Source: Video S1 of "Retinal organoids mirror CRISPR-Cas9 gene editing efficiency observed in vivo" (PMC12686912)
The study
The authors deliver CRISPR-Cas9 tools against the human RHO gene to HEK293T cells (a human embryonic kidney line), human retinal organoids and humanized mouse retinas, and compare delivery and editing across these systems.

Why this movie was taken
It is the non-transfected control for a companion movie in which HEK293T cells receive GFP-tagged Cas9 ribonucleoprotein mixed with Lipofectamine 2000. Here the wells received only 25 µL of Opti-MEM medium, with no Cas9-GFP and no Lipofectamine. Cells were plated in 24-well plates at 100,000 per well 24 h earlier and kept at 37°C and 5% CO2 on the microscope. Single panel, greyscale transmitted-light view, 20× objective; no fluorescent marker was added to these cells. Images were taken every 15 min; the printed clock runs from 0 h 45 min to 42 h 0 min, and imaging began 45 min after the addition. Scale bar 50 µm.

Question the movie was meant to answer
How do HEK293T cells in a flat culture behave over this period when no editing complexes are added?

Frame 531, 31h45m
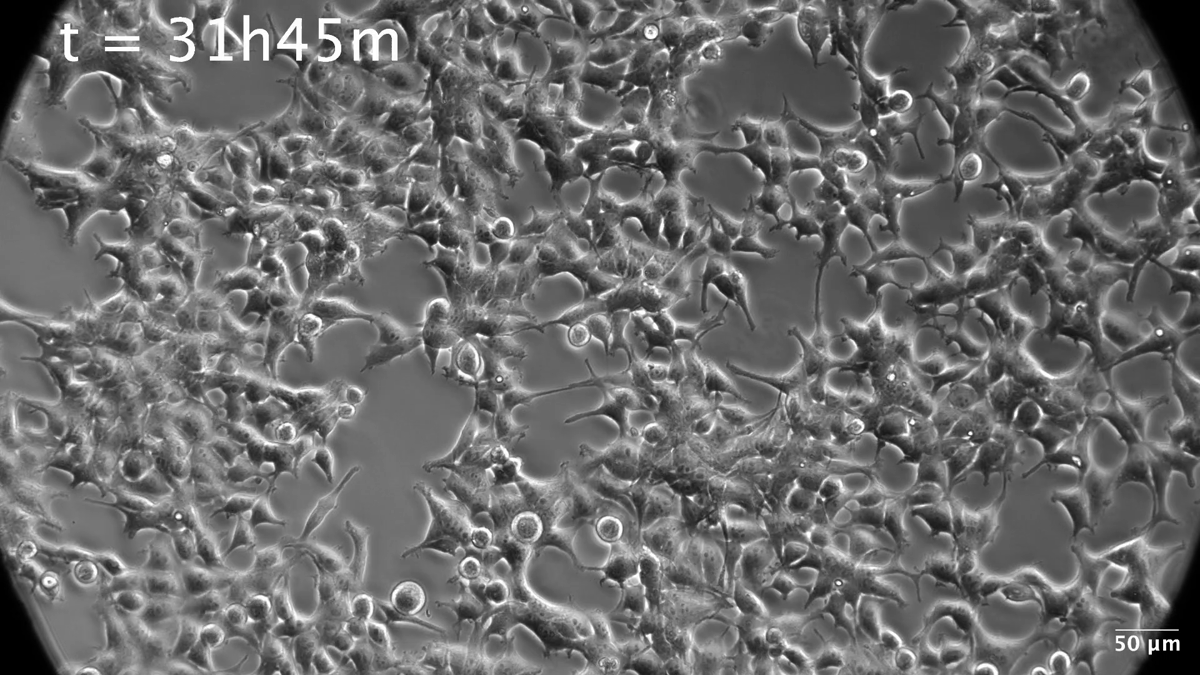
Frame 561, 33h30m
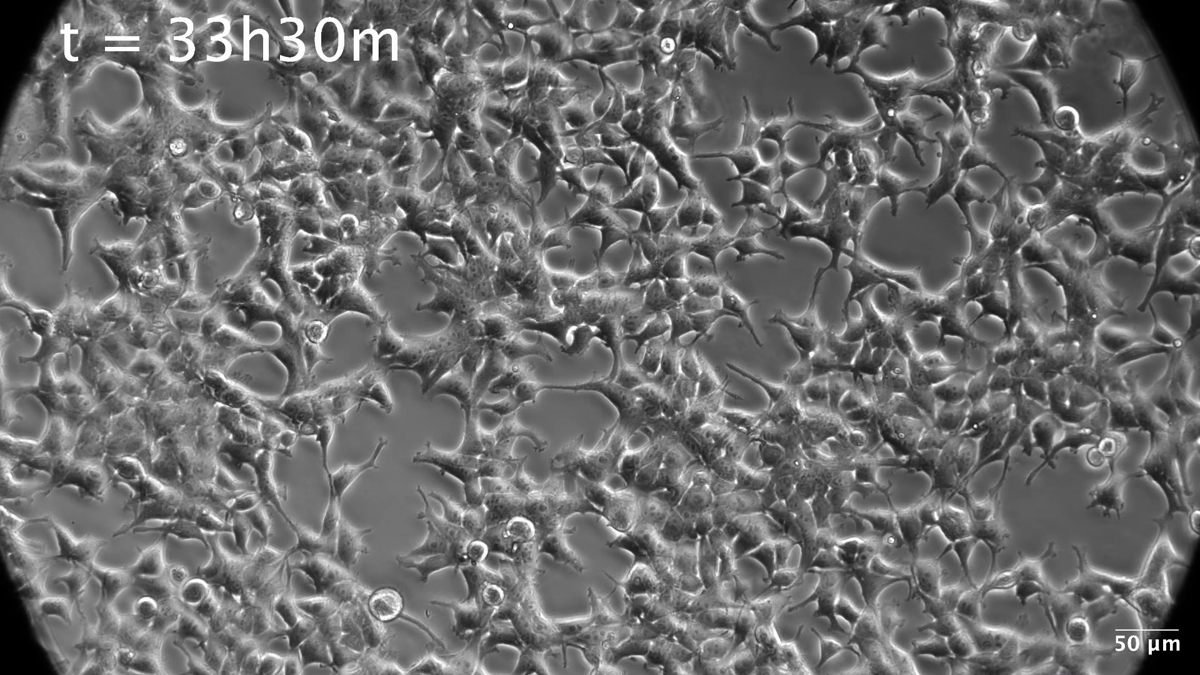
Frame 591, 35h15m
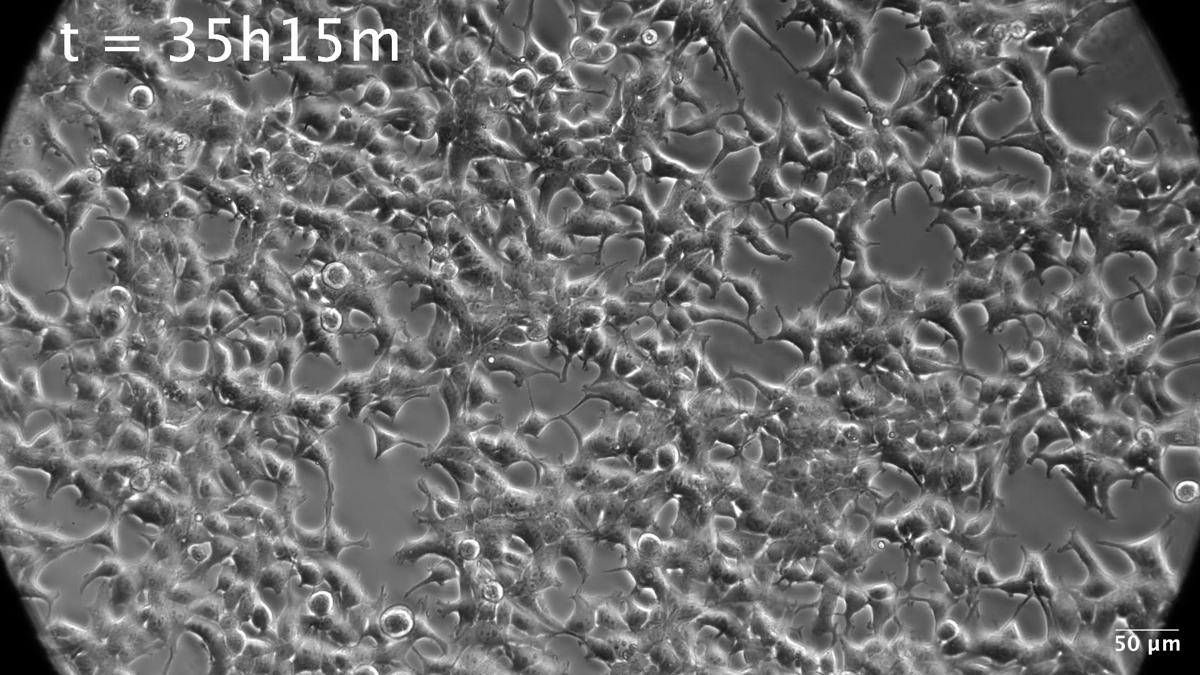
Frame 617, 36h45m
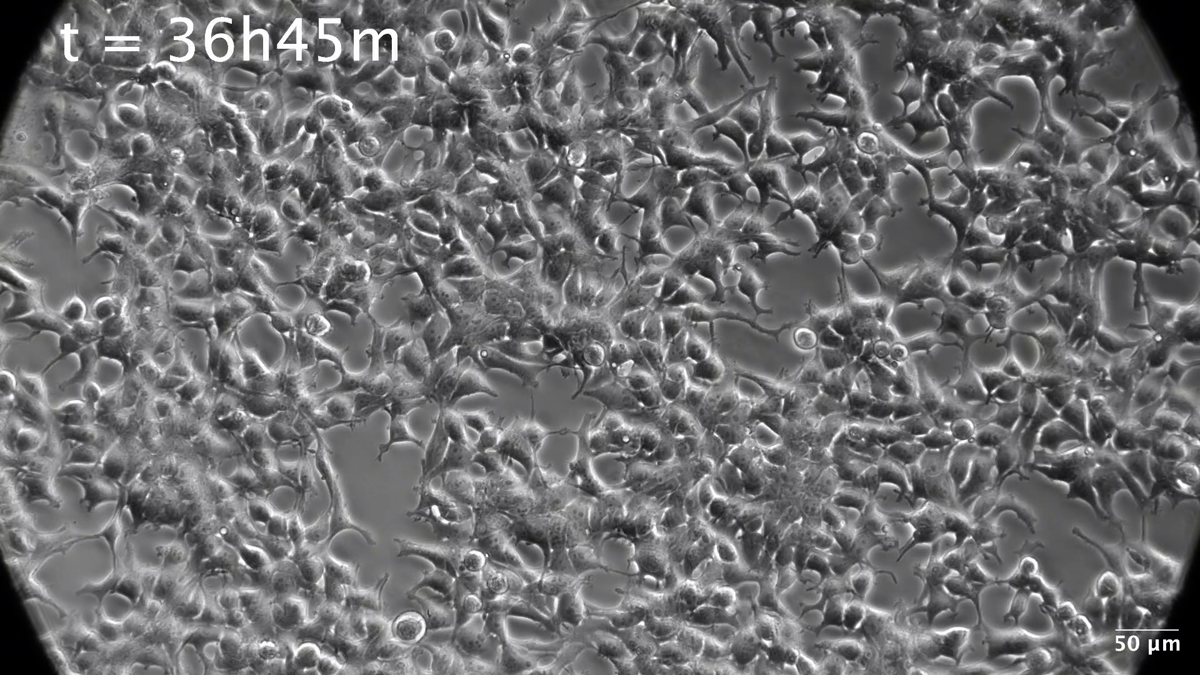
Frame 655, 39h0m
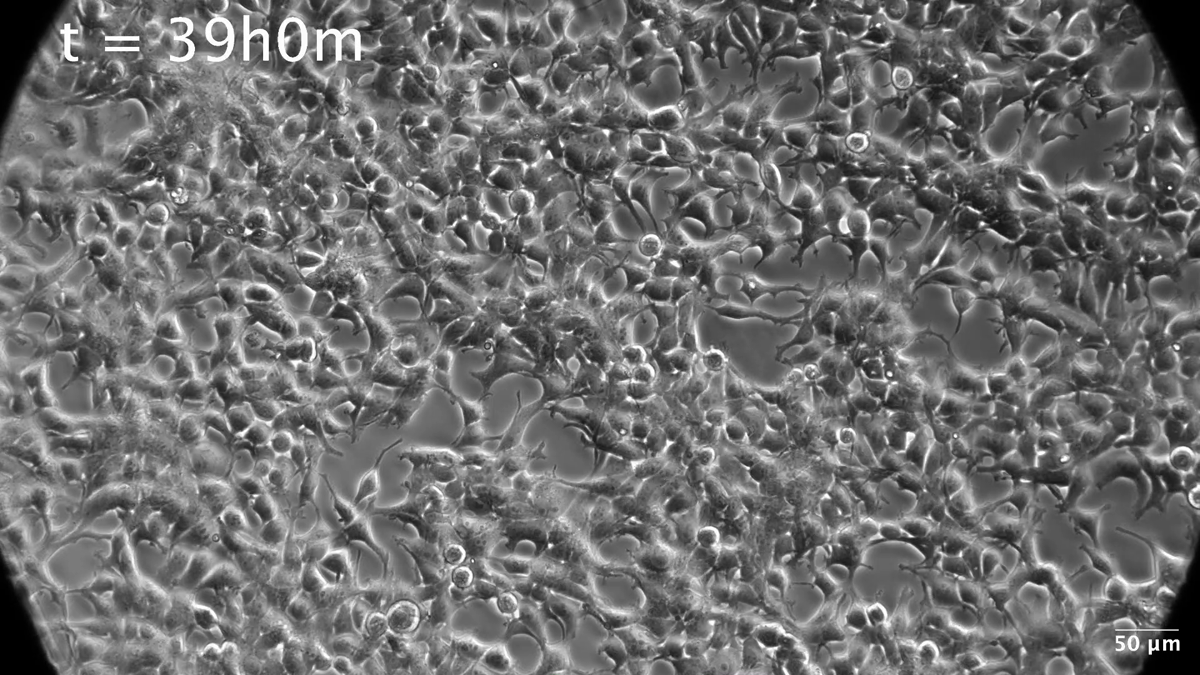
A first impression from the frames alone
Giant cell stays rounded for about nine hours, then becomes several bright lobes at once. Seen: the cell is a smooth, bright sphere from about 31h30m to 40h30m, larger than other rounded cells, and a cluster of several lobes at 40h45m. Most cells here go from rounding to a pair within about an hour. Established: prolonged spindle-checkpoint arrest can end in slippage, death or multipolar division, and polyploid cells with extra centrosomes are prone to all three. Inference: a spontaneous polyploid arrest in an untreated well. This matters because the same picture in the Cas9 well could be misread as DNA-damage arrest. It could also be a dead cell that stayed smooth until it fragmented.

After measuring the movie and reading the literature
Untreated cell stays round nine hours, then flattens
In an untreated culture, one human kidney-line cell that was not seen to divide for 31 hours rounded up as if to divide, stayed round for about nine hours while most cells that were checked split within about an hour, then bubbled at its edge and flattened again, apparently as one living cell.

What is missing comes first. No chromosome, spindle or death marker exists here, and the one mitosis test the images allow was negative: no clear steady plate at any of 37 time points, though plates can be read in other cells. Mitotic arrest is therefore inferred, in one cell.

The nine-hour round phase itself is real. The cell is attached and angular at 31h15, spherical at 37 of 37 distinct time points from 31h30 to 40h30, and lobed at 40h45. Of 15 other rounded cells checked by hand, about 13 become pairs within about 75 min; one of the other two stays round about 2.25 h. Repeated frames occur only within a time point and do not create the plateau.

The first reading needs two corrections. Size: about 24.5 um across against a mean of about 21 um for 13 comparison cells, the largest of which reaches 24 um; a less careful fit showed even less difference. "Giant" is too strong. Fate: the lobes are the exit, not the end. By 41h00 they form one scalloped mass, and by 41h30-42h00 a dark, granular, flat cell. That speaks against a dead cell.

Followed backwards by eye, the same cell shows no division or fusion for 30.75 h. Its area rises by about 30% between about 6 and 17 h, from few frames and without a control. No other cell was followed in this way, so how unusual this is remains unknown.

Best reading: spontaneous mitotic arrest ending in slippage or failed cytokinesis, about 65%. Multipolar division with unseen borders (17%) and rounding without mitosis (12%) remain. A second large cell rounds, lobes and flattens after about 3.5 h, but its plate-like bar may be a fold and its daughters are unresolved; it supports the reading only weakly. Cause and polyploidy are untested.

In the Cas9 well, one cell also stays round for over nine hours, without a visible exit. The full sequence thus repeats in 0 of 1 other movies, prolonged rounding in 1 of 1. Since it also occurs in the untreated well, long rounding alone should not be read as editing damage; no rates can be given.

The parts of the source paper looked at (text passages, Figure 1, mmc1) report only growth, division and movement; mmc4 was not opened. Drug-free slippage after up to 3 h is known in esophageal cancer cells, and drug-induced arrests average 12-30 h. What is left as new is one longer HEK293T example: a new case of a known kind. A chromosome reporter with DNA-content measurement would decide.

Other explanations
Multipolar or other division into several daughters: about 17%. For: three or more lobes at 40h45; the second large cell shows about three lobes at 33h45 and then a round lobe beside a dark crescent. Against: in the main cell the lobes merge into one mass within 15 min and no separate daughters are resolved; but the layer is crowded, borders could be missed, and only 75 min remain.
Detachment and reattachment without mitosis: about 12%. For: no chromosome marker, no plate seen. Against: sudden rounding and blebbing like that at mitotic exit.
Dead cell that stayed smooth and then fragmented: about 6%. For: long smooth sphere; no death dye. Against: no shrinkage, no persistent debris, and the mass flattens and spreads. Small round cells nearby (R about 10.3 px) that stay round for hours may be dying, but this was not tested, and they were not all followed to the end.
Frame repeats or editing: excluded as the cause; the round phase spans 37 distinct images with moving surroundings.
Light or culture stress as the trigger of an arrest is untested; the Methods describe the same imaging for both wells.

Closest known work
Nearest opened: PMC8257792 (passages read). Untreated esophageal adenocarcinoma cells filmed live; 11% of FLO (n = 18) and 28.6% of JH-Eso-Ad1 (n = 7) slip spontaneously after up to 3 h at a broad plate. Same: drug-free long mitosis then exit without division. Differs: chromosome dye, so mitosis is shown there; another cell type; much shorter arrest. Left as new: a single HEK293T example with a round phase about three times longer and 31 h of earlier history.
PMC3006339 (passages read): phase-contrast timing of slippage under a kinesin-5 inhibitor, means 12.4-30.4 h with cell death blocked. Same: long round phase then slippage. Differs: drug-induced.
Abstract only: PMC10257419 (tetraploid cells have longer mitosis under CENP-E inhibition), PMC13325660 (spontaneous viable multipolar mitosis), PMC3208627 (p53 and multipolar mitosis in tetraploids), PMC13672370 (slippage compared with other routes to genome doubling).
Six searches gave no HEK293T report of a drug-free arrest this long; weak evidence of absence.

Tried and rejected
Automatic detection and linking of rounded cells: the first was too slow; the second broke tracks (it cut this 9 h cell into pieces) and picked up gaps and text, so no rates were taken from it. A first radius fit caught different parts of the halo and put several dividing cells at 14-15 px, nearly equal to this cell; it was replaced by the edge fit of a check, which shows a larger difference, so the size difference depends on the method. One fit in a check (second large cell, frame 521) missed the cell; that fit and the group ratio it spoiled are ignored. Coverage doubling of about 12 h mixes spreading and threshold effects and is not a cell-cycle time. A steady metaphase plate was looked for and not found. An earlier claim that the small round neighbours never respread was withdrawn: they were not all followed to the end.

